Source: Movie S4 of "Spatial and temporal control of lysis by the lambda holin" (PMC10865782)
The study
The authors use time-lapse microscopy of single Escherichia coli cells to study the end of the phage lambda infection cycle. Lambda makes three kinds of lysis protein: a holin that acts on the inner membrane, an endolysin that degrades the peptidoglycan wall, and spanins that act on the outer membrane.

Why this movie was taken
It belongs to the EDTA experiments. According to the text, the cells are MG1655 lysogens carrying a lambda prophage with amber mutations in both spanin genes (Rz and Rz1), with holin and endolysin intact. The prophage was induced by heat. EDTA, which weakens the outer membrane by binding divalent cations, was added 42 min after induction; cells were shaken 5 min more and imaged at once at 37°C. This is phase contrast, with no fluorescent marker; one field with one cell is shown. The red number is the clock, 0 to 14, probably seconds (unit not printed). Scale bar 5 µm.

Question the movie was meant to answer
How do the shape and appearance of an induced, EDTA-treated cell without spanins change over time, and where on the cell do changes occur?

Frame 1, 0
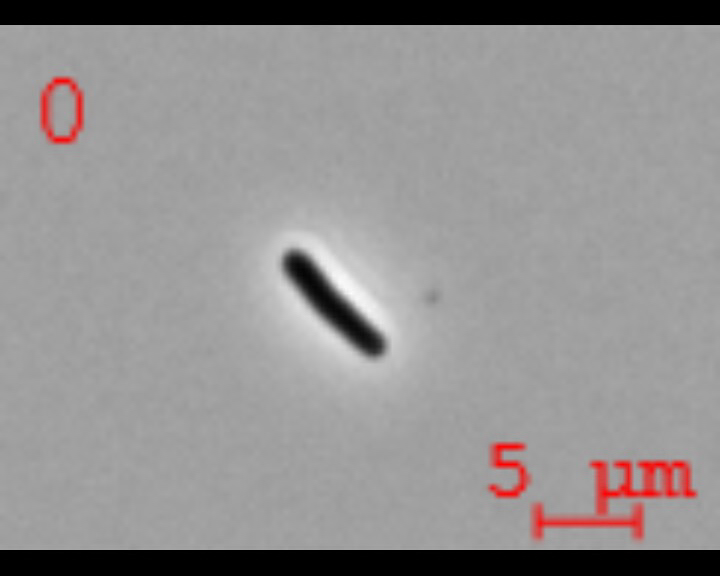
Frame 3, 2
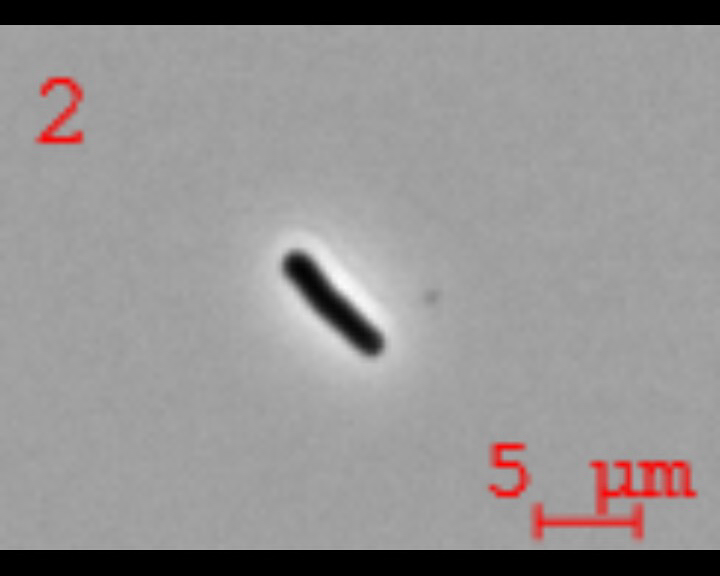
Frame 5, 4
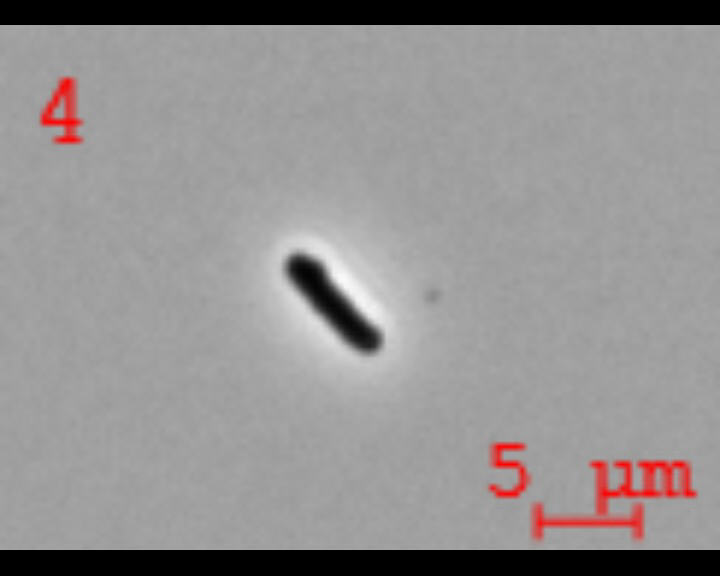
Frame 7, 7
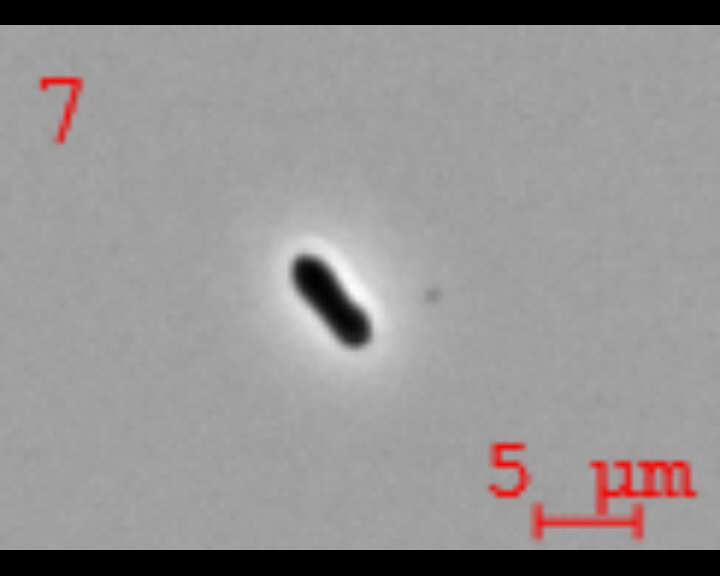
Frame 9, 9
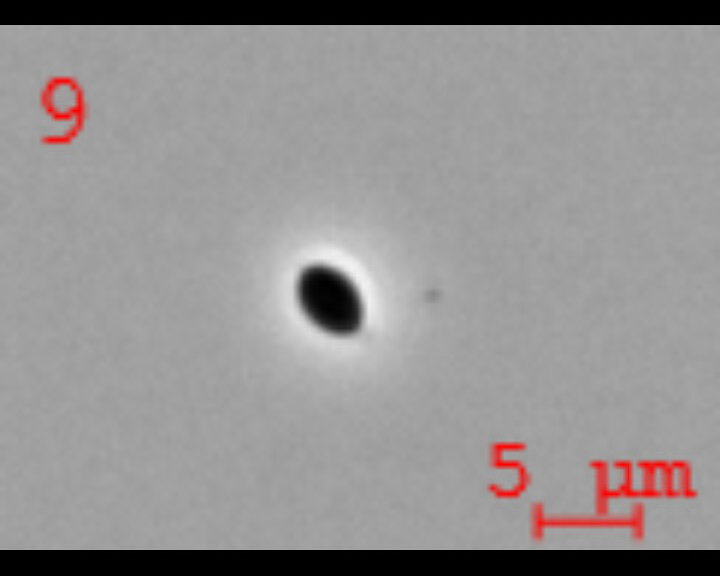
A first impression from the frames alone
Both focal bulges arise subpolar and on the same concave flank. Seen: a blunt bulge forms just short of one pole by clock 4. By clock 7 a second shoulder forms near the opposite end on the same side, leaving a waist between them, while the outer flank mainly straightens. The pole tips themselves are not the first places to deform. Inference: wall failure is not random here. The concave side may be cut or yield first because wall growth or composition follows curvature, or because subpolar zones border inert polar wall. The extra pressure stress expected on the inside of such a gentle curve is only a few percent, so geometry alone is a weak explanation. Two events in one cell could also share a side by chance.

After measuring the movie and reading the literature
Rounding cell swells near both ends first
In one phage-infected bacterium collapsing into a ball, swelling appeared just inside one end and a moment later near the other, but the measurements do not show that both swellings share the inner side of the curved cell.

Without spanins, a lambda-infected cell whose wall has been cut does not burst but rounds up inside its outer membrane. Movie S4 shows one such cell treated with EDTA. The first reader saw two bulges, both just inside a pole and both on the concave side, and suggested that wall failure follows curvature. Two tests this idea needs could not be run: there is no marker for holin or new wall, and only one cell of this class is available.

The near-end swelling is real, in 1 of 1 cell. By clock 4 the upper-left end is 28.2 px wide against 23.7 at mid-cell, with its maximum about 1.3 um from the tip. By clock 5 the other end swells too, leaving a waist (31.3/25.0/27.7 px). Three thresholds agree, and projected area is constant through frame 7.

The shared concave side is not established. In fixed axes the first swelling starts on the concave flank (4.3 against 0.3 px) but the second is mainly convex (0.8 against 5.1). From an arc centreline the second is even at clock 5 (13.6 and 13.5 px). Some numbers favour the first reader: one arc fit gives a 1.4 px concave excess at frame 7, and a concave shoulder stands out against the waist. Another comparison favours the convex side at both ends. The rod straightens and turns as it shortens, so the answer depends on the reference.

Elsewhere, shared concave swelling is seen in 0 of 2 clips with swellings near both ends. S3 clip 2 has blebs on opposite flanks. S8 looks opposite by eye, while contours put both on the convex side. S3 clip 1 has one bleb towards the concave side.

The likeliest cause, untested here, is endolysin release at one or a few holin sites near the ends; the paper finds about two rafts per cell, mostly polar. Against a pure holin account, secreted endolysin in S2 also gives a faint dumb-bell of about 10%, so end mechanics may contribute.

End-first deformation of spanin mutants is already in the paper (Fig 2B). What remains is small: the text says EDTA-treated rounding cells lose shape 'uniformly, without deforming from either pole', citing this movie, and Fig 3B goes straight from rod to oval. This cell passes through a short waisted stage, although its swellings sit just inside the tips. Re-scoring the 13 rounding cells for end and mid widths would show whether it is typical.

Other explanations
1) Concave wall is preferentially cut or weaker. For: first swelling in fixed axes, the frame 7 concave shoulder and 1.4 px excess, S3 clip 1. Against: second swelling in fixed axes is convex and by arc at frame 6 equal; S3 clip 2 has a convex-side bleb; S8 is not shared-concave on either reading. About 7%.
2) Subpolar zone yields because it borders inert polar wall, with endolysin everywhere. For: position about 1 um from the tips, weak dumb-bell in S2. Against: S2 lacks a clear focal bulge; S3 and S8 include swellings at or very near the tips. About 18%, possibly contributing.
3) Mechanics of a uniformly softening capsule. For: collars at both ends. Against: unequal size and timing. About 10%.
4) Optics: the phase halo is brighter at upper right, also around the final sphere, so 1 px side differences are unsafe. It does not explain a width change of 5-7 px at three thresholds. About 2% for the swelling itself.
Rivals 2 and 3 may act together with local release.

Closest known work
Nearest: PMC10865782 (opened), the source. Same strain and movie; reports end-first deformation without EDTA and polar blebs with EDTA, but describes the EDTA rounding class as uniform. Left as new: a measured waisted, near-end-first stage in one cell of that class.
PMC5295617 (opened, passages): spherical cells as the spanin-defective end point, citing Berry 2012; no bulge geometry in passages seen.
PMC8372035 (opened, passages): beta-lactam wall defects give a membrane bulge in E. coli; different cause, no curvature-side claim in passages seen.
PMC6052060 (opened, passages): MreB enriched at negative Gaussian curvature, the basis a concave-side idea would need; not about lysis in passages seen.
PMC7089770 (search abstract only, not opened): reports only weak correlations in its test of wall synthesis localisation.

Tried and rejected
Flank side in S4 was measured in three frames of reference (fixed lab axes; arc fitted to mid-cell or whole midline; fractional-length comparison with frames 1-3). They disagree: fixed axes give concave then convex; arcs give concave then near-equal, with a small concave excess at frame 7 in one fit; fractional length gives convex at both ends, which straightening can produce. None gives a firm shared side.
S8 by contour put both swellings on the right, against my reading by eye; the cell is S-shaped and tilting, so the side is left open.
S3 clip 2: the cell loses contrast and its width drifts down; a local convex-side peak of +1.4 to +3.0 px at 0.23 of length is clear, but the concave bleb was not recovered as a positive peak and rests on eye.
S5, S6, S7, S9 not opened. Searches on bulge side and curvature found no direct test.

